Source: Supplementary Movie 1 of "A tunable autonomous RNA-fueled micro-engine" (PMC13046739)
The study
The authors build a hinged arm from four DNA origami rods (each about 410 nm), cell-free. The first rod is anchored to glass; a 500 nm FITC-dyed bead sits at the arm's far end. An RNA linker can bind sticky ends beside the hinge; RNase H cuts RNA paired with DNA. They track the bead to study the arm's conformation.

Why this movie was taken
It is the control without RNA or RNase H, used to define the unfolded state. Left: bead position along one relative coordinate (dots; black, smoothed) against time. The whole plot is preprinted: blue, this control; red, RNA-only control; grey, presumably RNA plus RNase H. A vertical line marks playback time, about 0 to 100 s here. Middle: bead x-y positions in µm, blue and red dots presumably the same two controls, with a line for the recent path. Right: raw fluorescence; one bead is labelled as reference particle (fixed to the substrate, for drift), the other is presumably the device's bead. Scale bar 4 µm. Played at 10× real time.

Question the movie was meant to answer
How does the bead move, and over what region, when neither RNA nor enzyme is present?

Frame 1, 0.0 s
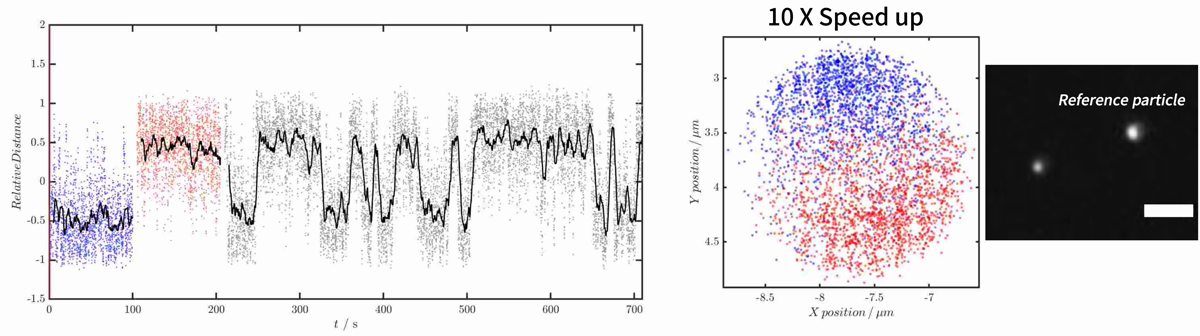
The device is a cell-free arm of four jointed DNA origami rods, its first rod fixed to glass and its far end carrying a 500 nm bead that makes the arm's conformation visible. By design, an RNA linker can pair with the sticky ends beside the hinge and hold the arm folded. RNase H cuts RNA in an RNA–DNA hybrid, so it should release that link while sparing the DNA, and fresh RNA could then refold the arm. Here both are absent, so the hinge has no linker to close it and the bead should move only by thermal motion within the limits of its tether.

At the start, no path has accumulated. The unlabelled bead lies about 8 µm from the reference particle, and its offset roughly matches the plotted coordinates, so it is probably the device's bead, near or within the control region. The preprinted data already show the full result: control positions average near −0.5 but scatter from about −1.1 to beyond 0.5, whereas RNA-only positions centre near +0.45. The two regions overlap, so a single position cannot always identify the state; occupancy over time must. What remains to be seen is how the bead explores the unfolded region.

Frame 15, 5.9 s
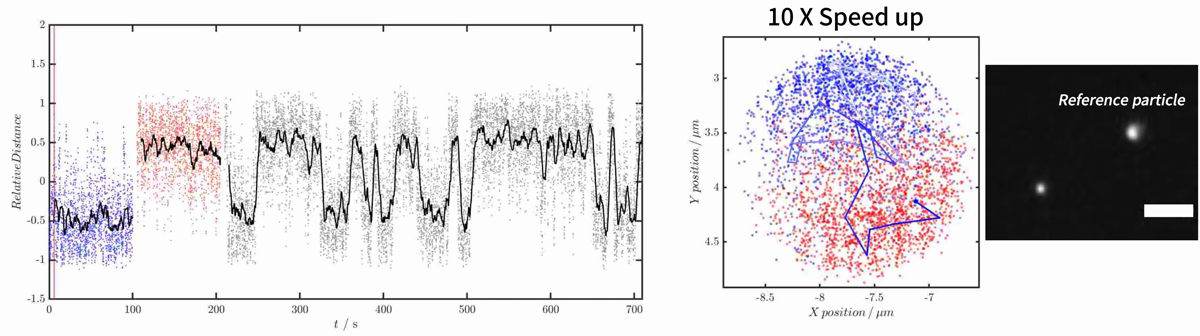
Thermal motion alone is swinging the unfolded arm through its range, including briefly into territory that the RNA-only device favours. For about 5 s the bead wanders back and forth mostly within the control region. By 5.9 s its path has crossed to y ≈ 4.6 µm and turned back to about 4.1 µm, while the reference particle stays put. The traced path and the fluorescence image move together, which supports the unlabelled bead being the device's bead.

With no RNA to link the sticky ends, this excursion is not folding. The flexible joints probably let the bead diffuse: for a free 500 nm bead in water, about 1 µm in a second is ordinary, though the tether and nearby glass should slow it. The smoothed trace stays negative here, so the visit is too short to count as a state change. The bead's varying brightness and sharpness may reflect motion in height as well.

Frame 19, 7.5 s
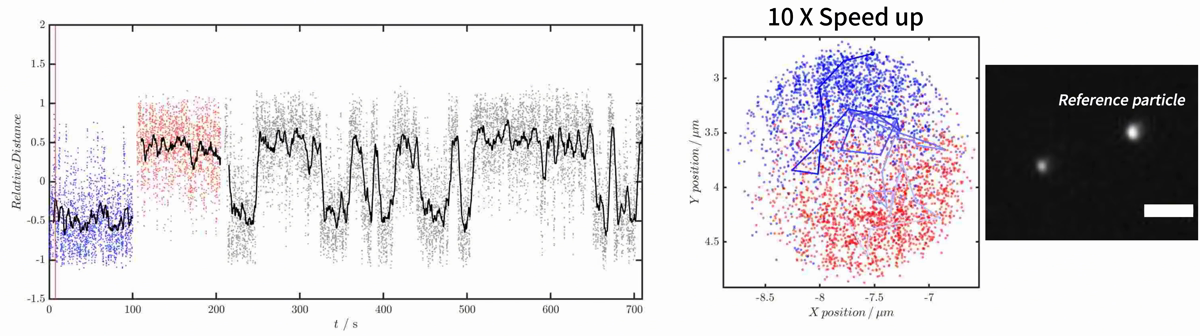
The unfolded arm has swung back into the control region on its own, with no enzyme needed. The bead first makes small turns among positions typical of the RNA-only device and swings out near the edge of the cloud. It then re-enters control territory, and by 7.5 s it reaches the far edge at y ≈ 2.8 µm. The fluorescence image agrees, and the reference particle has not moved.

A visit of roughly a second fits thermal wandering. A quick return does not by itself exclude a link, though: the RNA-only positions also spread well into control territory, so a linked arm too must roam. What separates the states is where the arm spends most of its time, and the smoothed grey trace holds its levels mostly for ten seconds or more. The bead stays within a disc about 2 µm across, roughly what three mobile rods (about 1.2 µm in reach) would allow. Its preference for one side probably reflects the anchored rod's direction and the hinge's geometry. The bead is dimmer and blurrier now, at the rim of its disc, perhaps because an arm lying that far out holds it at a different height.

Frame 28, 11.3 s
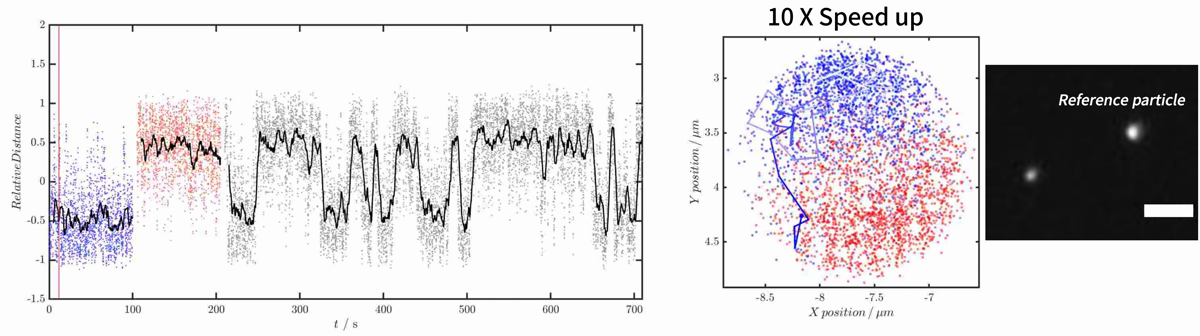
The unfolded arm is sampling nearly the full width of its preferred region before making another swing out of it. From the far edge at y ≈ 2.8 µm, the bead sweeps to one side (x ≈ −6.9), returns to the edge, then crosses to the opposite side (x ≈ −8.6) by about 10.9 s. It then takes a fast excursion along that flank to y ≈ 4.55 µm, among RNA-only positions.

So unfolding is a broad basin rather than one fixed pose. The hinge probably still lets the arm swing freely sideways, while its geometry biases the bead toward low y. If the plotted coordinate runs along the line joining the two clouds, which tilts about 18° from y, this sideways motion should register at only about a third of its size. A second excursion without any linker strengthens the case for thermal wandering. At 11.3 s the fluorescence puts the bead near y ≈ 3.5 µm, a point the path passed as it set out, so the path is running a fraction of a second ahead of the image.

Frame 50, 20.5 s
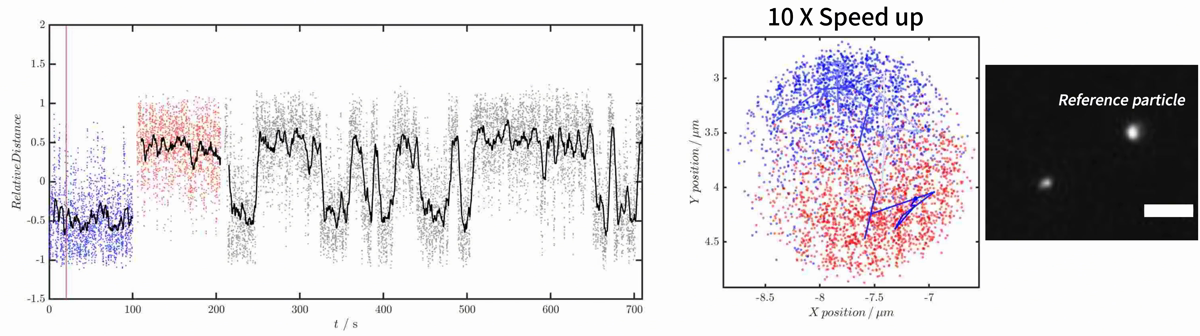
The unfolded arm keeps returning to its preferred basin, but its departures vary in length and direction. After 11.3 s the bead stays mostly at y ≈ 3.8–4.7 µm along the flank until about 13 s, so that visit lasts about 2 s. By 14.2 s the arm is back, and its paths keep to control territory through 17.6 s. It then dips briefly to y ≈ 4.1 µm, returns, and swings out again through the middle to y ≈ 4.5 µm. At 20.5 s it is still out, near y ≈ 4.1 µm, and the fluorescence agrees.

The bead keeps roaming during these visits, which argues against sticking to the glass. Motion alone cannot exclude folding, since RNA-only positions also spread widely, but with no linker present, thermal wandering remains the best explanation. The smoothed trace stays negative, so even 2 s out is not a state change. The hinge's geometry probably supplies the bias back.

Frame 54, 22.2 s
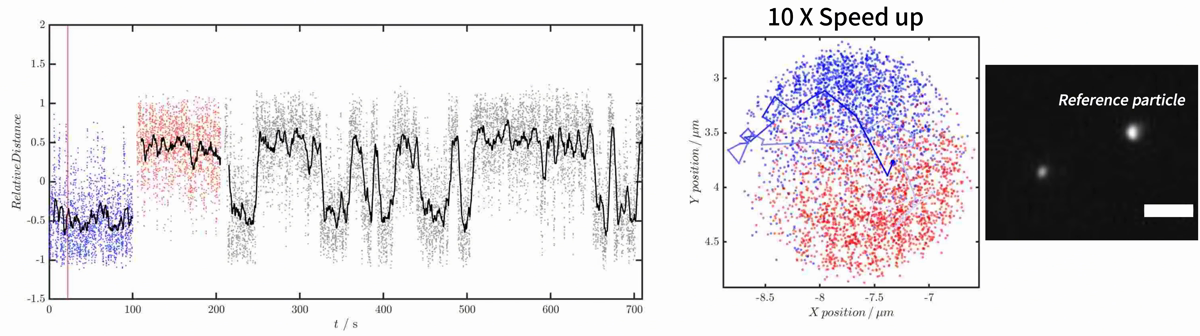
The unlinked arm ends its latest excursion and swings sideways almost to the limit of its reach. By 20.9 s the bead has left RNA-only territory and crossed to x ≈ −8.5 µm. By 21.3 s it has reached x ≈ −8.8, where dots of either kind are sparse, and made a small loop there. It then sweeps through the heart of the control region (y ≈ 3.1) and out to its border, near y ≈ 3.8, by 22.2 s.

The far point lies about 1.1 µm from the middle of the disc, close to the 1.2 µm that three mobile rods could span, so the arm is probably nearly straight and flat there. Only this outermost fringe is sparse. Control positions are common just inside it and scarcest near the disc's centre, which suits a fairly stiff arm tilting about one hinge better than a chain of freely jointed rods, whose end would more often lie near the centre.

The path does not advance between 21.3 and 21.8 s while the fluorescent bead moves, so this apparent pause is not evidence of sticking. The image also puts the bead nearer y ≈ 3.3 at 22.2 s, so fine timing remains uncertain.

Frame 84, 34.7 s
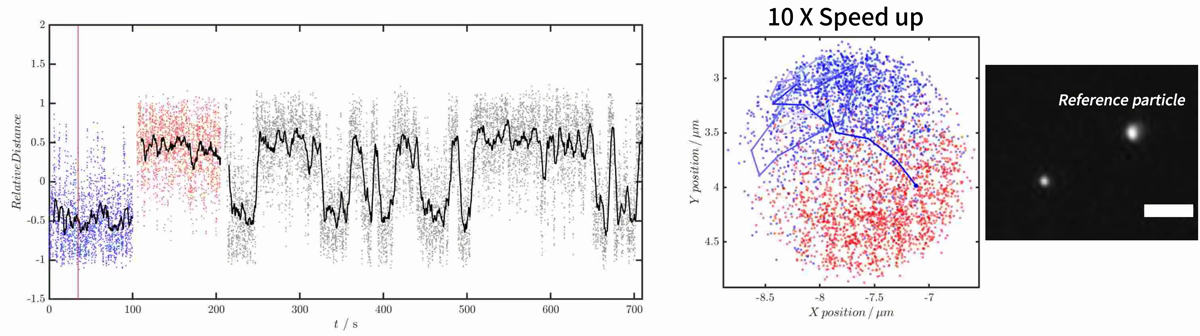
The unfolded arm keeps falling back into the same basin, with no sign of a lasting switch. The bead makes one more loop out to y ≈ 4.1 µm near the middle by 22.6 s. From 24.3 to 32.6 s its paths run mainly through control territory, crossing it repeatedly from side to side. Several dip into the mixed border, to about y ≈ 3.8–4.1 µm on either flank or through the middle, and then turn back. None reaches the heart of the RNA-only cloud. At 34.7 s a sweep from one flank has carried the bead to x ≈ −7.1, y ≈ 4.0, and the fluorescence agrees.

Nothing visibly traps the bead at the border, so the unlinked arm probably sits in one broad basin with a gentle bias, rather than hopping between two locked poses. It keeps only about a fifth of its position after 0.4 s and almost none after a second. Averaging over several seconds should therefore cancel these swings, which fits the smoothed trace staying near −0.5 while single positions scatter widely.

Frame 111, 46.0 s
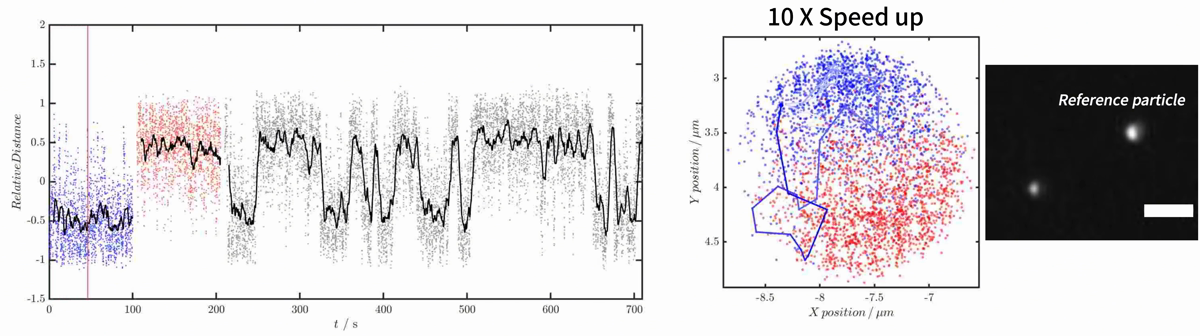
The unlinked arm spends most of this interval back in its preferred basin, then makes another deep swing toward positions typical of the RNA-only device and already turns home. After leaving the flank seen at 34.7 s, the bead makes tight turns near x ≈ −8.0, y ≈ 3.1 at 38.5 s. By 40.2 s its path criss-crosses most of the control region, so the tight turning was not lasting capture by the glass. At 42.3 s its image is stretched along its direction of travel, which probably means it moved appreciably within one exposure.

The deep swing comes after 45.2 s, when the bead was still at y ≈ 3.1. The path loops out to y ≈ 4.65, and its end marker is already back on the control-side flank at x ≈ −8.35, y ≈ 3.25 by 46.0 s. The fluorescent bead is still near y ≈ 4.6, so the path runs slightly ahead of the image. Thermal motion thus carries the arm far into the other state's range and toward home within about a second. RNA probably shifts how long the bead spends there rather than opening new territory. The smoothed trace stays negative, consistent with a passing visit.

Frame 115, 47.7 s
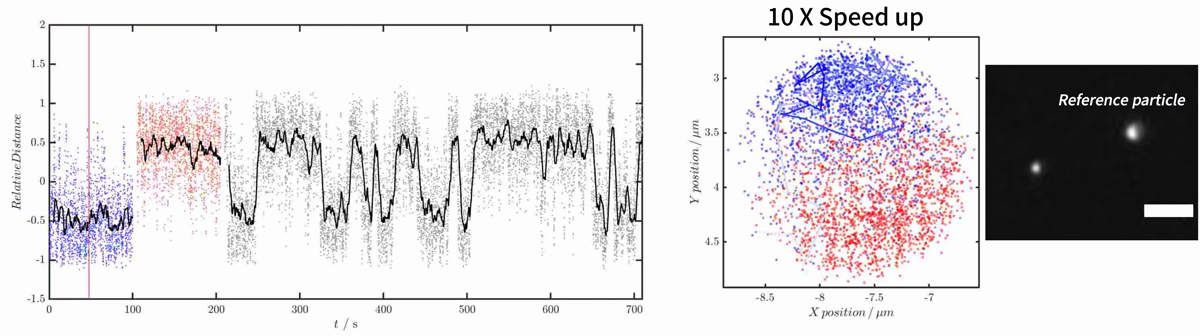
The unlinked arm has fallen straight back into its preferred basin, so the deep swing seen at 46.0 s was another passing visit, with a round trip of about 1 s. By 46.4 s the fluorescent bead is already near y ≈ 3.1 µm, which confirms the return the path had shown.

The arm then explores within control territory. The bead crosses to x ≈ −7.2, turns back along the border at y ≈ 3.6, and swings round to y ≈ 2.9 by 47.7 s, where path and fluorescence roughly agree.

The image moves about 1.5 µm back along y in 0.4 s. A free bead this size would typically spread about 0.9 µm along one axis in that time, so this is a large thermal step but needs no snap. A bias from the arm may have helped. The speed of one return also cannot rule out a link, because the RNA-only device's positions spread across the border too. The absence of any RNA, and the time spent at low y, are the better grounds for calling this unlinked wandering.

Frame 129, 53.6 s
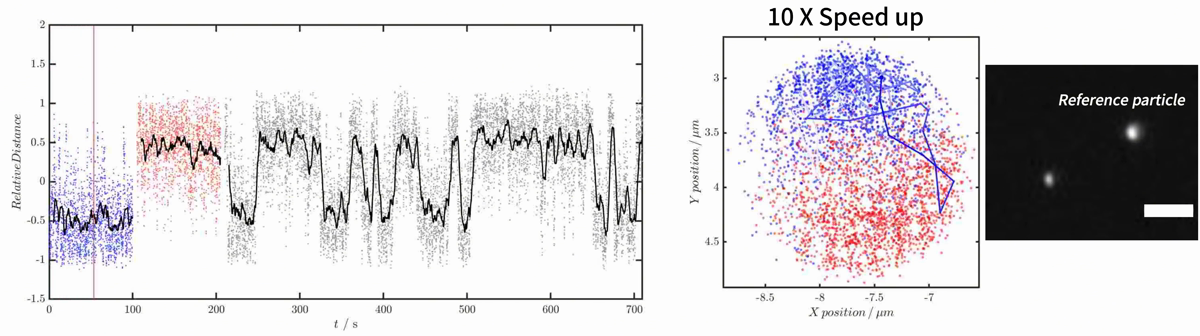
The unlinked arm makes several more short swings toward the RNA-only range and falls back each time in about a second. It first sweeps sideways to the border at x ≈ −6.7, y ≈ 3.7 µm and returns. By 50.6 s the path has dipped to y ≈ 4.1 and come back to y ≈ 3.2. Near 52 s it dips to about y ≈ 3.9 on the other flank and returns. After 52.7 s the arm swings out to y ≈ 4.2, and by 53.6 s the path's end marker is already back at y ≈ 3.0. The fluorescent bead still sits near y ≈ 3.9, matching an earlier point on the path, so the path again runs ahead of the image.

The arm returns in several short steps rather than one snap, as expected of diffusion on a gentle slope. A free bead this size spreads about 0.9 µm along one axis in half a second, so the speed of these returns says little about any pull. The repeated preference for low y is better evidence of bias, probably from the hinge's geometry.

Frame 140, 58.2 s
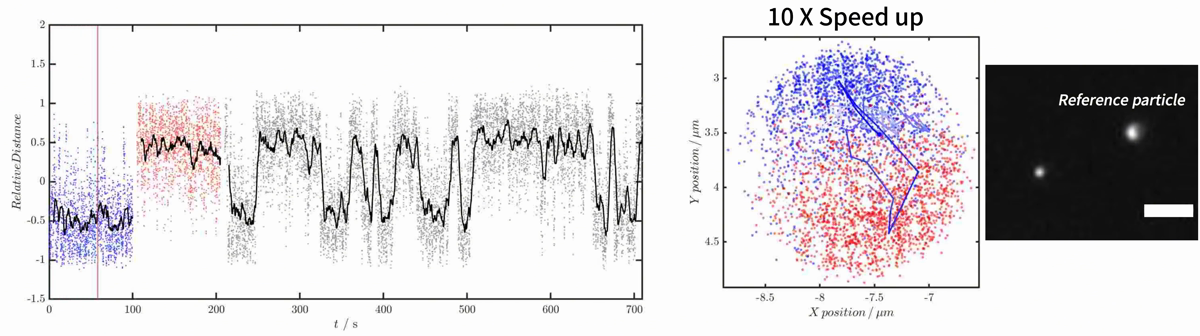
The unlinked arm makes one shallow and one deep swing toward the RNA-only range, and falls back from both. After roaming control territory, the bead crosses the mixed border by 55.2 s, reaching y ≈ 3.85 µm before turning back. By 56.1 s its path has swept to the opposite flank (x ≈ −8.4), and at 57.3 s it is making tight turns near y ≈ 3.4. It then passes through y ≈ 3.0, swings out to y ≈ 4.4 and returns to about 3.5, all by 58.2 s. Fluorescence also puts the bead on the control side by then.

That deep round trip took less than a second, so the excursions vary continuously in depth and duration, as expected of diffusion in one broad basin. Such visits may matter for folding: if they bring the sticky ends close together, they would give an RNA linker frequent chances to bridge them. Here nothing is present to catch the arm, and the smoothed trace stays negative.

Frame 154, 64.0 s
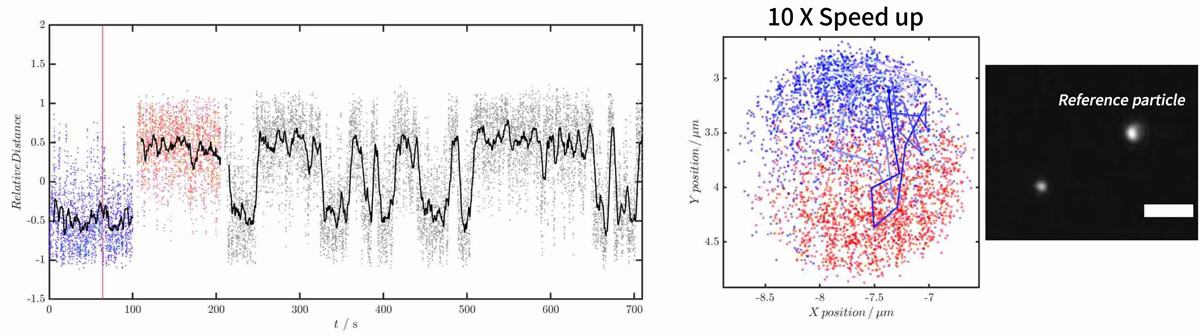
The unlinked arm swings the bead all the way round its range and then makes two deep swings in quick succession, still without settling on the RNA-only side. Soon after 58.2 s, the path runs down one flank (x ≈ −6.9 µm), across RNA-only territory at y ≈ 4.45, and back up the other flank (x ≈ −8.4), returning by 59.0 s. This circuit around the middle of the disc suggests that the joints, at least in projection, have no hard stop that separates the two regions.

Until 61.9 s the arm mostly sweeps sideways through control territory. It then swings to y ≈ 4.1 at 63.2 s, returns, and swings to y ≈ 4.35 before the path comes back to y ≈ 3.1. At 64.0 s fluorescence still shows the bead near that second far point, so the path again leads the image.

The smoothed trace has a small bump here, to about −0.3, so clustered excursions can lift the average slightly, but far short of the RNA-only level.

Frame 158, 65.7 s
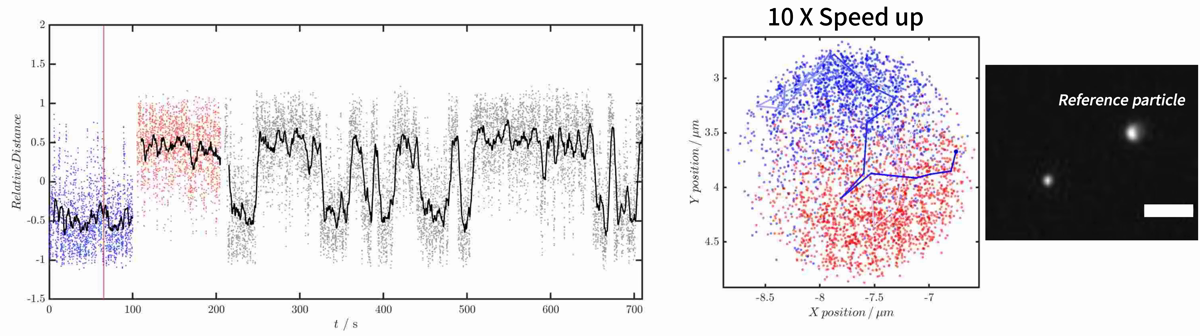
The unlinked arm completes its fall back to the control side, then drifts out again by a route along the border. The return that the path already showed at 64.0 s is confirmed: by 64.4 s fluorescence puts the bead near y ≈ 3.1 µm. The arm sweeps to the far flank (x ≈ −8.6) by 64.9 s, then back along the outer edge at y ≈ 2.8. By 65.7 s the path has dipped to y ≈ 4.1 and swung about 1 µm sideways to the opposite flank (x ≈ −6.75, y ≈ 3.7), with the fluorescent bead close by.

Here the bead is about 1 µm from the disc's centre, so the arm is probably well extended again. RNA-only positions crowd this flank even at modest y. Control positions near the border are split about evenly between the two flanks, so the unlinked arm's own bias points almost straight toward low y. It is the linked arm's preference that is turned sideways, so the two preferred poses are probably not exact opposites. Nothing here looks like a lasting state change.

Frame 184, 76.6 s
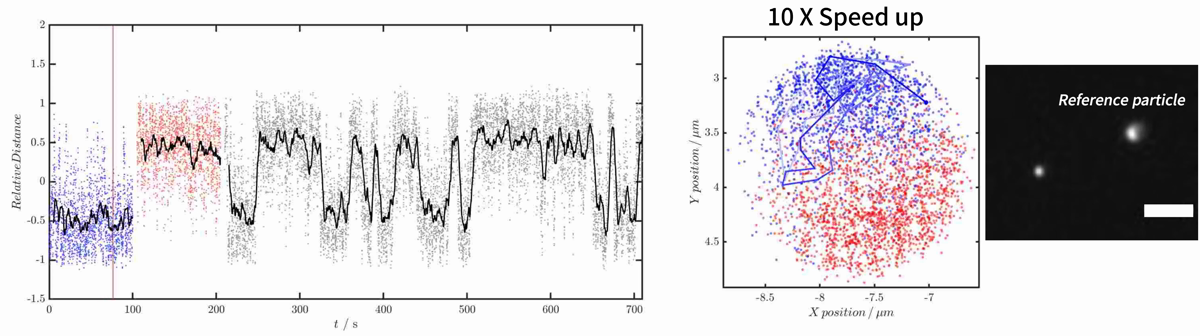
The unlinked arm makes one more deep swing, then settles into a quieter stretch in its preferred basin. By 67.4 s the bead's path has looped through RNA-only territory to about y ≈ 4.3 µm and come back to the border, ending on the flank at x ≈ −6.8. From 69.5 to 74.9 s its paths sweep control territory from flank to flank and dip no further than y ≈ 3.7. The arm then dips twice on the far flank (x ≈ −8.4), to y ≈ 3.9–4.0, and is back along the outer edge by 76.6 s. Fluorescence also places the bead on the control side, slightly behind the path.

The smoothed trace falls from its bump at about −0.3 to near −0.6 over this stretch. Clusters and lulls like these probably need no slower process. The arm forgets most of its position within about half a second, and the trace seems to average roughly 5 s, so each average contains only about ten independent positions. Chance alone should then make it drift by about 0.1, with occasional swings of a few tenths. That is much smaller than the roughly 1-unit switches in the grey trace.

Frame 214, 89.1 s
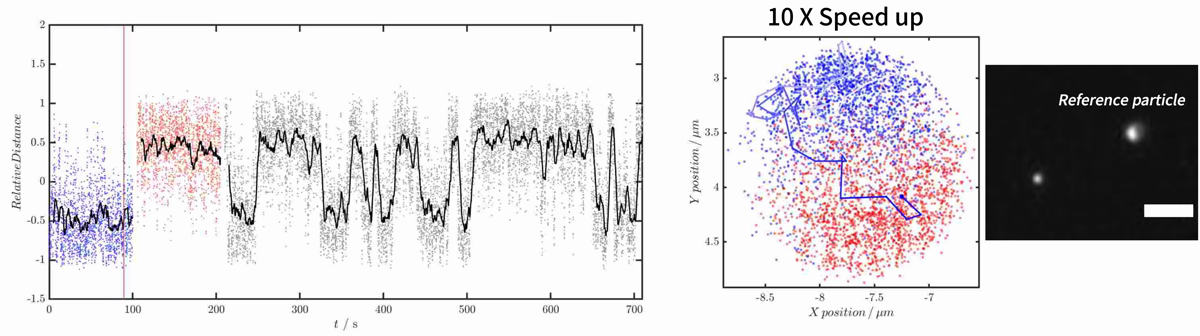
The unlinked arm stays mostly in its preferred basin for about ten more seconds, then wanders diagonally across nearly its whole range into RNA-only territory. From 78.7 to 87.0 s the sampled paths sweep the control region on both flanks and dip no deeper than about y ≈ 3.9 µm. By 89.1 s the bead's path has left tight turns near x ≈ −8.6, y ≈ 3.3, crossed the border and reached x ≈ −7.05, y ≈ 4.25. Fluorescence still places the bead near y ≈ 3.75, matching an earlier point on the path.

The arm crosses in several modest steps, with no single snap, which again suggests a gentle slope. In this control the bead lies beyond y ≈ 4.0 in about 5% of images, against nearly 80% in the matching zone at low y. If the motion is at equilibrium, the bias is only about 2.5–3 kT. An RNA linker with a moderate number of base pairs could easily overcome that. The smoothed trace remains negative, so this is not yet a lasting switch.

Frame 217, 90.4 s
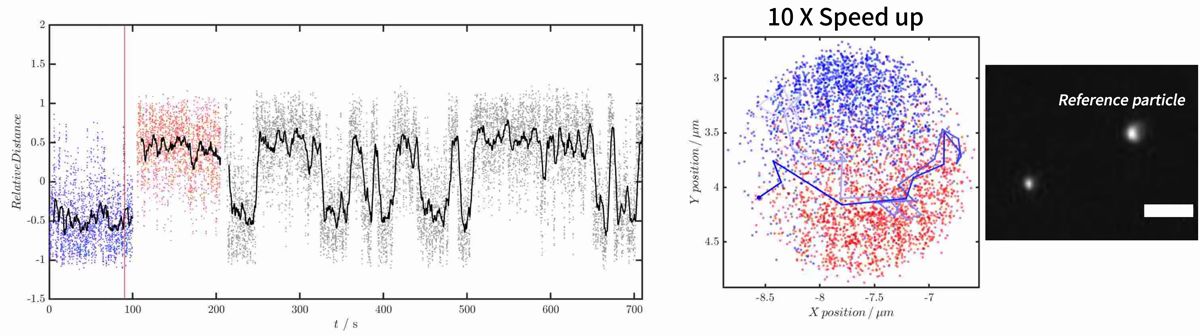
The unlinked arm stays out in the territory RNA-only positions favour and swings almost from one side of its reach to the other without settling. The deep position the path showed at 89.1 s is confirmed: by 89.5 s fluorescence puts the bead near y ≈ 4.15 µm while the path stands still. The bead makes tight turns there, then reaches one flank (x ≈ −6.7, y ≈ 3.75) by 90.0 s. It then retraces its way back, crosses the middle at y ≈ 4.15, and is on the opposite flank (x ≈ −8.55, y ≈ 4.1) by 90.4 s.

Fluorescence agrees at both ends, so the 1.8 µm displacement in about 0.45 s is real. A free bead would typically move about 1.2 µm in the plane in that time, so this is a large but ordinary thermal swing. The joints and glass probably add little drag here. The preceding tight turns were therefore not lasting capture, and the smoothed trace remains negative.

